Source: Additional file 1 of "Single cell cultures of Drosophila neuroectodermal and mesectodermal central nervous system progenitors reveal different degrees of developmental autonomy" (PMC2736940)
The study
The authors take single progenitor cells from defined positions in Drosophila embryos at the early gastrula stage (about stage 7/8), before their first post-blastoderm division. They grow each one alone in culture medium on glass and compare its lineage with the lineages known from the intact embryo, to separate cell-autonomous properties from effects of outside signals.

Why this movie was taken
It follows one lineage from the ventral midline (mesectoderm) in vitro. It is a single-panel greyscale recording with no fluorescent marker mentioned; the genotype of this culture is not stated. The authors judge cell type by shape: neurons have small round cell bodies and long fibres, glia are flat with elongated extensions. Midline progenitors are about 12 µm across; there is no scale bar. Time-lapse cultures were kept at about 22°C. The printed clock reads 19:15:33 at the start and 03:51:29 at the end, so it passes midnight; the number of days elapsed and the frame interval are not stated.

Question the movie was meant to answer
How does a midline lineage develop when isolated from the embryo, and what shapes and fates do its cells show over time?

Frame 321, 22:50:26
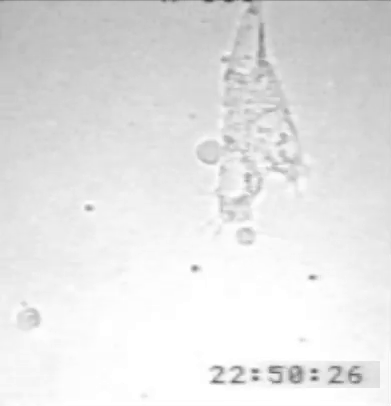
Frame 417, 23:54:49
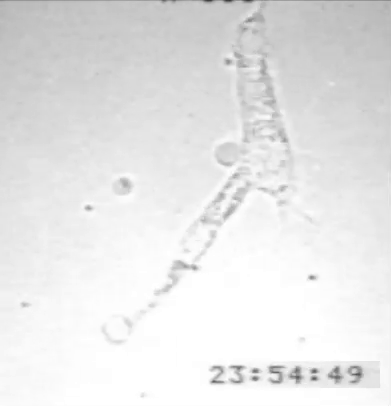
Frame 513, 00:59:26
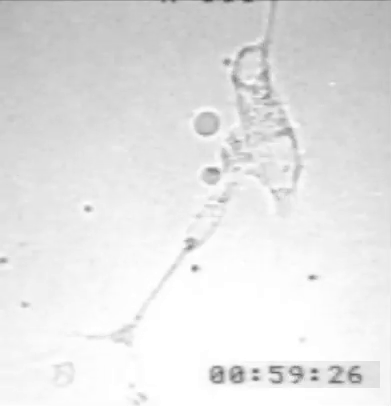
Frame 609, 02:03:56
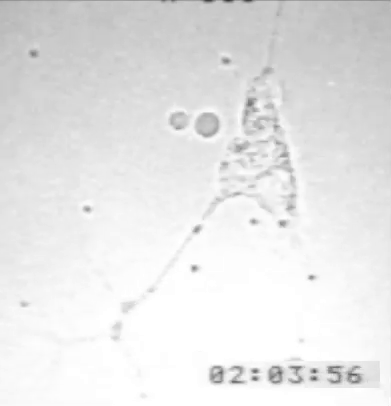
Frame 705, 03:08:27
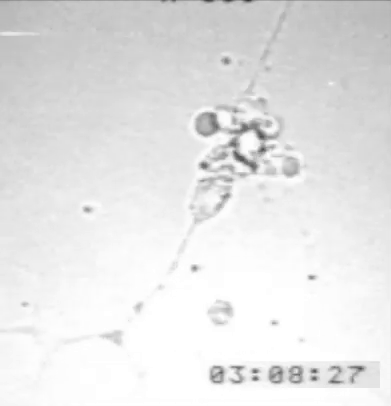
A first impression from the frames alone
The long fibre is made by the cell body withdrawing from a stationary tip, after the probable nucleus reverses direction. Seen: the clear oval moves outward until about 00:24. Between 00:24 and 00:39 it reverses, and by about 01:31 it is back at the main mass, while the process tip stays at nearly the same place on the glass. Most of the fibre length gained in this interval therefore comes from body movement. Inference: this is nuclear or somal translocation inside an elongated cell, driven by myosin, dynein or elastic recoil. The order is unusual beside the textbook picture of a growth cone leaving a stationary body, and it matters because fibre length is used to call neurons.

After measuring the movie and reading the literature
Cell body slides back, lengthening its fibre
In one small fly nerve-cell culture, one cell gained most of the straight part of its long fibre over about 74 minutes by sliding its body back roughly 18 micrometres towards its sister cells while the fibre's far end stayed put.

What cannot be tested comes first: there is no nuclear or cytoskeletal label, no inhibitor and no cut, so the cause of the movement is open. The quantitative claim rests on one cell, the only one with body and tip both in view.

In that cell the first reader's description holds. Until about 00:24 the process tip and the clear oval both move outward. Near 00:28-00:32 the oval turns round, and by 01:38 it is back beside its sisters, about 18 µm away, while the tip moves about 1-2 µm. Of 126 px gained between oval and tip (frames 461-571), withdrawal supplies 117 and tip advance 9. The field did not drift, an unguided trace agrees, and the tip detector does see an advance of about 100 px earlier. A third, width-based detector failed on a glass speck and gives no support either way.

The claim must be kept narrow. Straightened images show the oval sliding like a bead through a cell of nearly constant reach: the rear neck is used up as the front shaft lengthens. That reach was laid down earlier by ordinary tip advance, over the reader's full window the tip share is about a fifth, and branches grow beyond the tip later. Withdrawal makes the shaft in this window, not the whole fibre.

The other survivor also draws back leaving a fibre, but its tip is off-frame. Neither of the two other movies gives a clean repeat. The withdrawal is partly undone: after the central cell starts to fragment (about frame 665-673) the body slides outward by about 50 px with the tip fixed. It starts 10-18 minutes late and is slow, which speaks against simple recoil. In Additional file 2 a pair moves outward in about five minutes as its tether thins, but this precedes fragmentation of the third cell. Pull between tip and clone is my first choice only narrowly over cell-intrinsic nuclear movement.

The paper reports the change from glial to neuronal shape with long fibres. Fig. 2B shows only before and after, and no other figure shows this clone. It does mention a pair in another lineage leaving and rejoining its cluster along a fibre. Lengthening of an axon by a body leaving a fixed tip is established in zebrafish, and retraction versus extension is an old dispute in stem-cell work. This is a real, well-measured single new case of a known kind, useful as a caution against reading fate from fibre length.

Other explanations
(a) Cell-intrinsic movement of nucleus and soma by dynein or myosin, without pull from the clone: 0.4. For: sharp reversal, fast phase about 0.6 µm/min, both directions, and a delay after the death. Not separable from the pull model here; needs inhibitors, labels or cutting.
(b) Ordinary tip-led outgrowth in this window: 0.03. Tip supplied 9 of 126 px. It does explain the earlier reach and the later branches.
(c) Stress-driven narrowing that leaves a retraction fibre: 0.15. For: a neighbour dies soon after and both survivors narrow. Against: the tip spreads and branches for two more hours and the oval translates rather than simply shrinking.
(d) Oval is a vacuole or debris: 0.05. Debris passes (f417, f483-489) but the oval stays within the cell outline in the strips viewed. A nuclear label would be needed to close this.
(e) Drift or splice: under 0.01.
Rivals a and c are about cause and can hold together with the seen kinematics.

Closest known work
Nearest, opened: PMC5561127, zebrafish olfactory placode, 'retrograde axon extension': bodies move away from axon tips anchored to the brain, mainly passively; it cites earlier cases in C. elegans dendrites, hindbrain motoneurons and cerebellar granule cells. Same: fixed tip, moving body. Left as new: one case in an isolated Drosophila midline clone on glass, with a body that first goes outward, reverses, and later partly returns.
PMC8187441 (opened): stem cells taking neuron shape; records the dispute whether such processes arise by cytoplasm retraction or active extension, and argues for extension. Same question, different cells.
PMC2736940 (source, opened): shape conversion reported, kinematics not.
PMC6400498 (abstract only): C. elegans dendrite tips carried away from bodies; the tip moves, so opposite geometry.
PMC11790904 (abstract only): leading-process extension raises membrane tension and triggers somal translocation; candidate mechanism, forward direction.
Drosophila culture searches returned no matching report; limited to open-access titles and abstracts.

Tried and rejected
Speck centroids failed first from wrong coordinates, repeated correctly. Width-based soma detector failed on the glass speck. Upper-cell kymograph too textured to trace; its heights are by eye. S2 pair centroids unstable and include the tether; replaced by the edge kymograph. Rejected: that the whole fibre arises by withdrawal; simple elastic recoil as the cause of the late return (10-18 min lag, about 50 min long); my earlier statement that the S2 pair jumps as the third cell dies (a check shows it jumps minutes before fragmentation).

